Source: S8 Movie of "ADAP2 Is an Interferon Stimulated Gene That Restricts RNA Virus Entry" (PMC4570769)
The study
The authors examine ADAP2, a protein with an Arf6 GTPase-activating (GAP) domain and two PH domains, in cultured human cells. They express tagged ADAP2 to see where it sits and how it moves in the cell, and separately test whether it affects infection by several RNA viruses.

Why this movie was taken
It is one of three live-imaging movies, each pairing tagged ADAP2 with a different marker of the endosomal or lysosomal system. Here U2OS cells were co-transfected with GFP-Rab7 (green, marker of late endosomes) and DsRed-ADAP2 (red, the position of ADAP2). Both proteins are expressed from plasmids; the text describes no virus or drug for this movie. The file is a single merged panel; where the two colours overlap it appears yellow. Filming began about 48 h after transfection at 37°C, with an image every 10 min. The file has 50 frames; no clock or scale bar is visible in the frames supplied, and the scale is not given.

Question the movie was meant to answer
How are ADAP2 and the late endosome marker Rab7 distributed relative to each other in living cells over time?

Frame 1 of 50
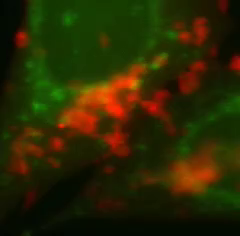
These U2OS cells carry two tagged regulators of membrane traffic. Rab7 is a small GTPase that, when GTP-bound, sits on late endosomes and recruits effectors for dynein-driven transport and fusion with lysosomes; in its GDP form it is extracted into the cytosol. ADAP2 stimulates GTP hydrolysis on Arf6, a regulator of plasma-membrane and endosomal traffic, and its PH domains can bind phosphoinositides. The movie asks whether ADAP2 structures carry Rab7, and whether that association lasts as endosomes move and mature.

At the start, ADAP2 is mostly on large, discrete bodies rather than spread through the cytosol. Many are packed against what is probably the nucleus of the upper cell, a smooth, faintly Rab7-positive area; a similar cluster lies in the neighbouring cell, and other bodies are scattered toward the periphery. Rab7 forms a diffuse pool plus small puncta, many without ADAP2. The two signals meet mainly along the nuclear side of the cluster and on a few bodies at its end, while most peripheral ADAP2 bodies lack obvious Rab7. Some ADAP2 compartments may therefore be late endosomal, but crowded neighbours could blur together at this resolution. Overexpression, or DsRed's tendency to oligomerise, might also enlarge or cluster these bodies.

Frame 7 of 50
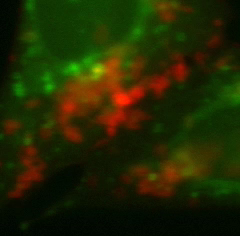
Over about an hour, the ADAP2 compartments rearrange while mostly remaining separate from the Rab7 late endosomes. The packed juxtanuclear cluster loosens into distinguishable bodies, and the neighbouring cell's cluster also spreads outward. Such movement probably reflects transport along microtubules, but 10 min sampling hides individual paths.

Overlap becomes concentrated in a small patch against the nucleus during the second half of the interval, while brighter Rab7 puncta beside it carry little ADAP2. The patch's persistence over several frames favours sustained contact or a shared compartment over chance passing, though stacked organelles remain possible.

ADAP2 also borders round spaces lacking both markers, conspicuous at 10 min and no longer evident by 50 min, while an intense ADAP2-only body persists beside them. They lie on a seam of weak diffuse Rab7 that runs between the two nuclei from the cell-free gap, probably the border between the cells. They could therefore be short-lived gaps between cells as easily as fluid-filled vacuoles. Some ADAP2 bodies have dim centres, suggesting ADAP2 on a limiting membrane rather than only in solid aggregates.

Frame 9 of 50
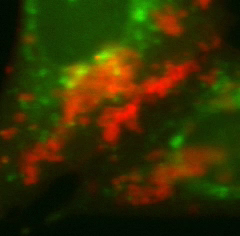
The juxtanuclear cluster is drawing ADAP2 and Rab7 compartments into closer contact, while the outer ADAP2 compartments stay almost free of Rab7. The single overlap patch persists for the first 10 min, with ADAP2 becoming stronger relative to Rab7. By 20 min, overlap occupies several sites along the nuclear side of the cluster, including where Rab7 puncta had carried little ADAP2. ADAP2 bodies probably gather among late endosomes near the nucleus, where dynein commonly delivers them. Tethering, fusion or ADAP2 recruitment onto Rab7 membranes could each produce this, as could stacking in depth; the cluster is also brighter, so a focus shift may contribute.

Farther from the nucleus, separate ADAP2 bodies join into an elongated chain within 10 min; by 20 min it has narrowed in the middle into two lobes. The chain runs along the probable border with the neighbouring cell, on the upper cell's side, and remains Rab7-poor. ADAP2 membranes may be gathering near the cell margin, and proximity alone need not bring Rab7 onto them. In the neighbouring cell, a bright Rab7 body lies between its nucleus and this border with little ADAP2 of its own, so the association is selective even near the nucleus.

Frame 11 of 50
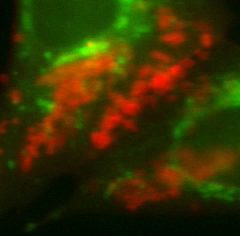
Rab7 late endosomes and ADAP2 compartments sort back into neighbouring layers, so much of the overlap that spread along the nucleus was probably close packing rather than fusion. After 10 min the Rab7 sites there are still separate and mixed with ADAP2; by 20 min they form a nearly continuous, Rab7-rich band against the nucleus, with the ADAP2 mass just beyond it, and fine-scale overlap across the field is no greater than chance. Gathering of late endosomes by dynein could build such a band, although loss of ADAP2 from shared membranes or a focus shift could also contribute.

The separation is incomplete. One small ADAP2 body stays with the Rab7 patch at the nuclear edge throughout, suggesting stable contact or a shared organelle. Within the ADAP2 mass, a faint ring carrying both markers is visible at the end, consistent with a vesicle whose limiting membrane holds both.

The ADAP2 chain along the cell border stays in place, pinched near its middle. Rounded bodies become easier to tell apart along it, favouring crowding over wholesale fusion when it formed, and they remain Rab7-poor.

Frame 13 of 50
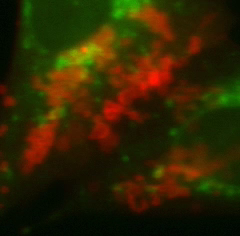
ADAP2 compartments mix back into the Rab7 band beside the nucleus, so the layering seen earlier was a passing arrangement, not a lasting sorting step. Within 10 min overlap spreads through the still-bright band; by 20 min ADAP2 also reaches its nuclear side and separate Rab7 patches remain. Rab7 looks weaker then across the whole field, including its diffuse pool over both nuclei, so the band itself has not clearly lost Rab7. Such rapid reversals fit shifting contacts among motile organelles, though exchange of ADAP2 on shared membranes, or a focus change, could contribute. The small ADAP2 body at the nuclear edge stays with Rab7 throughout, whereas the faint double-labelled ring cannot be followed with confidence.

Elsewhere, ADAP2 bodies gather without gaining much Rab7. Two near the nucleus's far flank become one elongated mass abutting a Rab7 cluster, and those at the cluster's outer end pack tightly. Several bodies in the border chain now have dim centres, supporting ADAP2 on limiting membranes. In the neighbouring cell, a small body carrying both markers appears beside the ADAP2 cluster, so overlap remains selective.

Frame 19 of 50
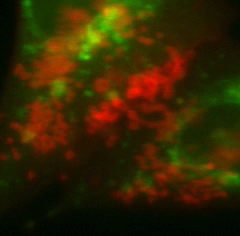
Shared ADAP2-Rab7 sites persist and travel while the ADAP2 assembly on the cell border stays Rab7-poor, so association depends on the compartment more than on crowding. Beside the nucleus, the overlap patch and its small ADAP2 body move together for 50 min; that body is no longer distinct at 60 min. The nucleus itself retreats as blurred ADAP2 covers part of it, so nuclear movement or a focal shift may carry the group along. A second double-labelled patch, clear from 10 min, shifts outward between the two ADAP2 clusters on that side. Such joint movement favours shared membranes or tethering over chance stacking.

ADAP2 compartments also become finer: about 60 resolvable bodies become about 80, through fission, dispersal of clusters or sharper focus. The border chain compacts into a nearly continuous band by 20–40 min, then separates into two masses, again suggesting reversible clustering. Rab7 puncta pass nearby, but only one small double-labelled body appears, late, near the break. The peripheral cluster loosens into smaller bodies, some dim-centred, with a Rab7-bearing one at its edge, probably reflecting dispersal along microtubules, although fission is possible.

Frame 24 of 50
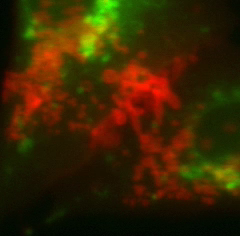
The Rab7-poor ADAP2 assembly on the cell border opens into a branched meshwork and sends struts into the neighbouring cell's territory. A tapered strut seen from 10 min persists and lengthens; by 40 min ADAP2 is nearly continuous from the border to the cluster beside the neighbouring nucleus, and unlabelled holes punctuate the mass. A membrane cannot simply join two separate cells, so either one cell's margin overlies the other, the struts belong to the neighbouring cell, or the cells share cytoplasm; this view cannot say which. ADAP2 may line tubules, vacuole walls or plasma-membrane folds, and in other cells it moves to the plasma membrane after growth-factor stimulation (PMC3527619), but end-to-end bodies could look similar.

A round ADAP2 body stays distinct for 40 min before abutting the mesh; a Rab7-bearing spot touches it at 30 min and is gone by 40 min, suggesting transient contact rather than maturation.

Rab7 instead concentrates in the juxtanuclear regions, with ADAP2 overlap persisting at both nuclei. The double-labelled patch between the outer ADAP2 clusters seems to move back inward at 20–30 min, probably by dynein, though its identity is uncertain across 10 min gaps. Those clusters then become nearly continuous while remaining largely Rab7-poor.

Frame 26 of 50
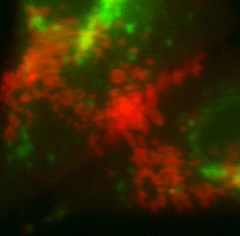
The ADAP2 meshwork folds back into a compact mass on the cell border within 10 min, so its openings were probably gaps between mobile membranes, or short-lived vacuoles, rather than a fixed scaffold. The strut toward the neighbouring nucleus's cluster survives, while by 20 min a rod-like arm stands apart on one flank and a beaded ADAP2 extension reaches outward along the border itself. Contraction alongside extension fits membranes pulled by opposing microtubule motors or actin remodelling at a cell margin, although a focus shift could also close the holes.

The large round ADAP2 body that had abutted the mesh separates again, first showing a slightly brighter rim, which argues for contact without fusion and for ADAP2 on a limiting membrane. A Rab7-bearing spot touches the mass at 10 min and is no longer there at 20 min, another brief encounter that leaves the mass Rab7-poor. Rab7–ADAP2 overlap still persists beside both nuclei, while several Rab7 puncta near the upper nucleus carry little ADAP2.

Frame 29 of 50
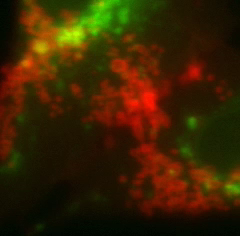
Parts of the ADAP2 network thin and split while the Rab7-ADAP2 sites beside the nuclei hold together, again suggesting that compartment identity matters more than crowding. The chain linking the upper nucleus's cluster to the central assembly becomes sparse by 20 min and is interrupted by 30 min. The beaded extension along the cell border separates too, leaving a bright ADAP2 body with smaller ones beyond it. The bridge from the central mass to the neighbouring nucleus's cluster stays unbroken, so links are lost selectively. Uneven motor pulling on clustered organelles could do this; membrane fission or focal drift could contribute.

The main overlap patch shifts along the upper nucleus, whose dark area comes back into view, so nuclear movement may carry it. Near the cell edge, what appears to be a Rab7-rich body becomes a double-labelled patch within 10 min and remains so, suggesting ADAP2 recruitment, fusion or stable docking.

The large round ADAP2 body shows a faint rim from 20 min and stays distinct where it touches the mass, giving modest support to the limiting-membrane reading. Some Rab7 bodies beside the neighbouring nucleus remain ADAP2-poor.

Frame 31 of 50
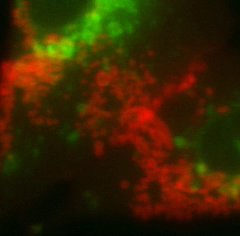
The ADAP2 bridge across to the neighbouring nucleus's cluster, which never broke, broadens, and the arm along the cell border relinks to the central mass, so that arm's earlier separation was probably reversible clustering rather than lasting fission. By 10 min ADAP2 loops thicken the bridge, and the bright outer body becomes a branched arm; by 20 min this arm is a straighter, beaded and fainter link to the mass. The chain toward the upper nucleus's cluster, by contrast, stays interrupted. Renewed microtubule transport or reshaping of connected membranes could do this, although focus may hide or reveal links. The large rimmed body stays distinct.

A Rab7 spot meets a tapered ADAP2 strut at 10 min; by 20 min an ADAP2-poor Rab7 body lies just beyond the mass, consistent with another brief contact. A nearby juxtanuclear Rab7 body has gained ADAP2 signal, if it is the same one, through recruitment, docking or overlap in depth.

Beside the upper nucleus, the shared patch persists but becomes more Rab7-rich as ADAP2 gathers in a layer just outside it. The enlarging nuclear profile again suggests nuclear movement or focal drift contributes to this partial sorting.

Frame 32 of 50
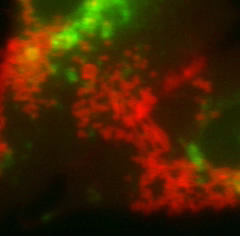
The Rab7-rich membranes and the ADAP2 layer beside the upper nucleus shift past each other within 10 min, yet a few compartments keep both markers, so their partial sorting continues. The shared patch sits farther along the nuclear edge, while ADAP2 fills the area it occupied. Inside that ADAP2 mass, a round body carrying both proteins now stands out; it could be a piece left behind by the patch, a newly docked late endosome, or one stacked in depth. Small ADAP2 spots also dot the Rab7 cluster farther along, consistent with local docking or recruitment.

Beside the neighbouring nucleus, an elongated, ADAP2-poor Rab7 body replaces two separate spots, one of which had carried both markers. They may have met or fused, or one stretched during transport; either way, that spot's apparent ADAP2 gain was probably brief contact or overlap.

The beaded ADAP2 arm along the cell border is linked to the central mass only faintly, little changed from before, while the central mesh stays Rab7-poor and firmly connected to the neighbouring cluster.

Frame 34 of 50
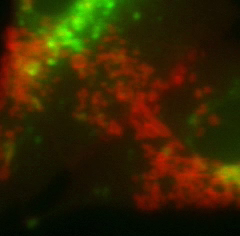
One double-labelled compartment shifts toward Rab7 while the central ADAP2 assembly stays Rab7-poor. The round body within the upper nucleus's ADAP2 cluster persists, but its ADAP2 falls by about a third while its Rab7 is unchanged at 10 min and only about a fifth higher at 20 min. ADAP2 dims by about a fifth across the field, so much of the shift is shared by the whole picture, perhaps through focus or bleaching. Its persistence still favours a shared or stably docked compartment over chance stacking. The large rimmed ADAP2 body comes to lie against the Rab7 cluster without clearly gaining Rab7.

Beside the neighbouring nucleus, the elongated Rab7 body becomes rounded against the ADAP2 cluster within 10 min. By 20 min it is gone from there, and a large overlap patch lies farther along the nuclear edge. It may have joined the weaker patch already there, by docking or fusion, although more of that patch may have moved into view.

The central ADAP2 mesh, now on or just past the border toward the neighbouring cell, reshapes into a lens and then a straight-edged wedge, nearly separating from the neighbouring cluster. Such a form suggests membranes under tension or a vacuole wall more than packed round bodies. The outer arm approaches the mass again, supporting reversible links.

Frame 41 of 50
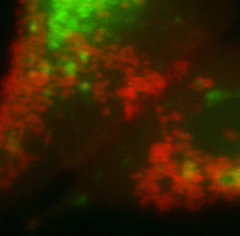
The ADAP2 bridge between the central mass and the neighbouring nucleus's cluster thins, breaks and stays open, while Rab7 concentrates at particular compartments. The wedge narrows by 10 min to a straight strand that lasts until about 30 min and is broken by 40 min. The mass, which had sat on the cell border, then withdraws to the upper cell's side. Withdrawal fits a strand under tension: motors or actin may have stretched a membrane tubule, or a cell margin spread over its neighbour may have retracted, and fission and detachment look alike here. A ringed ADAP2 body within the mass at 50–60 min again supports limiting-membrane localisation.

A Rab7 body meets the strand's far end at 30 min, and a body carrying both markers lies inside that cluster by 60–70 min. If it is the same body, it docked, fused or recruited ADAP2. The nearby overlap patch resolves into a Rab7-filled core ringed by ADAP2, with overlap at the edge; ADAP2 vesicles packed round a late endosome explain this as well as a shared membrane.

The upper nucleus leaves view. The main Rab7 cluster that had lain beside it becomes compact and ADAP2-poor, and fine-scale overlap falls close to chance at 40–50 min. The round double-labelled body apparently persists, most Rab7-rich at 20 min and about balanced again by 50 min, and Rab7 spots enter the adjoining ADAP2 network.

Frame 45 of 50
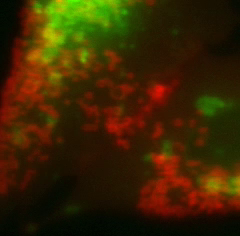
The central ADAP2 assembly comes apart into separate compartments, so much of it was probably packed vesicles; this weakens the earlier idea of one tensioned tubule or vacuole wall. Rings emerge at 10 min, the mass becomes a loose column by 20 min, and small bodies, some rimmed, scatter from 30 min, remaining mostly Rab7-poor. Release of tethers and microtubule transport could do this; ADAP2 itself can bind tubulin and stabilise microtubules (PMC3527619). Alongside, a dim diagonal streak of ADAP2 runs along the border between the two cells, where diffuse Rab7 is lowest, and condenses into a bright focus by 40 min. ADAP2 at apposed or overlapping cell margins is a likely reading of the streak; Arf6-linked membrane ruffling is one guess for the focus, bodies entering focus another.

In the upper cell, ADAP2-Rab7 overlap returns along the Rab7 cluster's outer flank from 20 min, reversing its ADAP2-poor state. The Rab7 body at the neighbouring nucleus meets ADAP2 at 10 min, then enlarges while staying ADAP2-poor, perhaps by gathering late endosomes. Other Rab7 bodies dock at the nearby ADAP2 cluster's tip, where overlap remains local. That cluster's round unlabelled space persists throughout, favouring a vacuole over a passing gap.

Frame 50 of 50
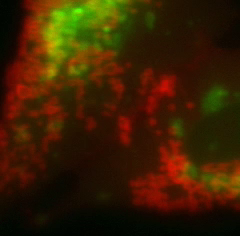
ADAP2 compartments keep regrouping while Rab7 stays concentrated in one cluster in the upper cell and at sites around the neighbouring nucleus. The bright ADAP2 focus stretches along the cell border into a hooked rod by 30 min and splits into bead-like bodies by 40–50 min, so it was more likely clustered vesicles or a transient tubule than a ruffle. Microtubule motors could align and part such bodies; fission is also possible.

In the upper cell, Rab7-ADAP2 overlap persists along the cluster's outer flank and extends into the ADAP2 network, well above chance until 40 min and lower at 50 min. A loop with Rab7 on part of its ADAP2-bearing rim appears at 50 min, perhaps a docked late endosome or a shared membrane. Other rimmed ADAP2 bodies in that cell remain Rab7-poor.

At the neighbouring nucleus, two Rab7 bodies slide along its edge. One lodges against the ADAP2 cluster with overlap only at their border, favouring docking over merger.

Overall, the association is partial and selective: durable at some sites, brief at others, and absent from most outer ADAP2 compartments.

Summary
Rab7, when GTP-bound, marks late endosomes and recruits effectors that link them to dynein and lysosome fusion. ADAP2, an Arf6 GAP with two PH domains, can bind membrane phosphoinositides. In these cells the two proteins label largely different, mobile compartments that meet at selected sites. At 0 min, large ADAP2 bodies pack beside the upper nucleus, touching Rab7 along its edge. Overlap there spreads, sorts into layers and remixes between about 60 and 120 min, so much of it is reversible contact. A second, Rab7-poor ADAP2 assembly forms from about 70 min along a seam of weak diffuse Rab7, probably the border between the two cells. From about 220 min it is linked to the neighbouring nucleus's cluster; by 250 min ADAP2 bodies are small and often ringed, while Rab7 concentrates beside both nuclei. The border mass becomes a wedge by 330 min, its bridge breaks by 370 min, and it scatters from about 430 min. At 490 min, overlap lines the flank of the upper cell's Rab7 cluster. Microtubule motors probably drive much of this, but were not tested; movement of the upper nucleus out of view and focus drift contribute.

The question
The movie answers this partly. ADAP2 and Rab7 overlap partially and selectively, mainly beside the nuclei, while most outer ADAP2 compartments stay Rab7-poor and many Rab7 bodies stay ADAP2-poor. Of the bright Rab7 area, the share also bright for ADAP2 is no more than chance at 100 min (15% against 18%), about 43% against 25% at 260–280 min, near chance again at 370–380 min, and about 44% against 26% at 450–480 min. In the border region it concerns 5% or less of ADAP2 area after 220 min. Frame 13 shows the shared juxtanuclear band; frame 26 overlap beside both nuclei and a Rab7-poor central mass; frame 34 a double-labelled body inside the upper ADAP2 cluster; frame 50 overlap on the upper Rab7 cluster's flank. Some associations last several frames and others about one. One focal plane, 10 min sampling, dense packing and overexpression prevent separating a shared membrane from docking or stacking.

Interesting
1. ADAP2 rims surround dim centres, and an unlabelled space in the neighbouring cluster appears to persist from about 250 to 490 min. GFP-ADAP2 alone also forms clustered rings in the study's S1 movie, so neither DsRed nor added Rab7 is needed, and some ADAP2 rings carry LAMP1 in S9. ADAP2 may coat vesicle membranes and border a vacuole, perhaps a macropinosome. Confidence is moderate for rims, low for identity. Dextran uptake, a membrane dye and electron microscopy could test it.

2. Rab7 changes from scattered puncta and a weak perinuclear rim to intense clusters without a rise in its total signal, as its diffuse signal over the neighbouring nucleus and in the cytosol falls by about a fifth. Redistribution onto clustered membranes fits better than rising expression, although bleaching and the departing upper nucleus complicate this. ADAP2 bodies become smaller and about twice as numerous, and total ADAP2 signal rises by about 40%; altered fusion and fission, rising expression or better focus could explain it. Confidence is moderate for Rab7, low for ADAP2. Z-stacks, endogenous tagging, dynein inhibition and GAP-dead ADAP2 would help.

3. The ADAP2 mass, its arm and its straight bridge lie on or across the apparent cell border, and the mass withdraws to the upper cell's side when the bridge breaks. Elsewhere ADAP2 can move to the plasma membrane, where it restrains Arf6 (PMC3527619), so ADAP2 may mark apposed or overlapping cell margins; a stretched tubule or aligned vesicles are equally possible. Confidence is moderate for the position, low for the cause. A membrane marker, a second cell label, z-stacks and second-scale imaging with nocodazole or actin inhibitors could distinguish them.

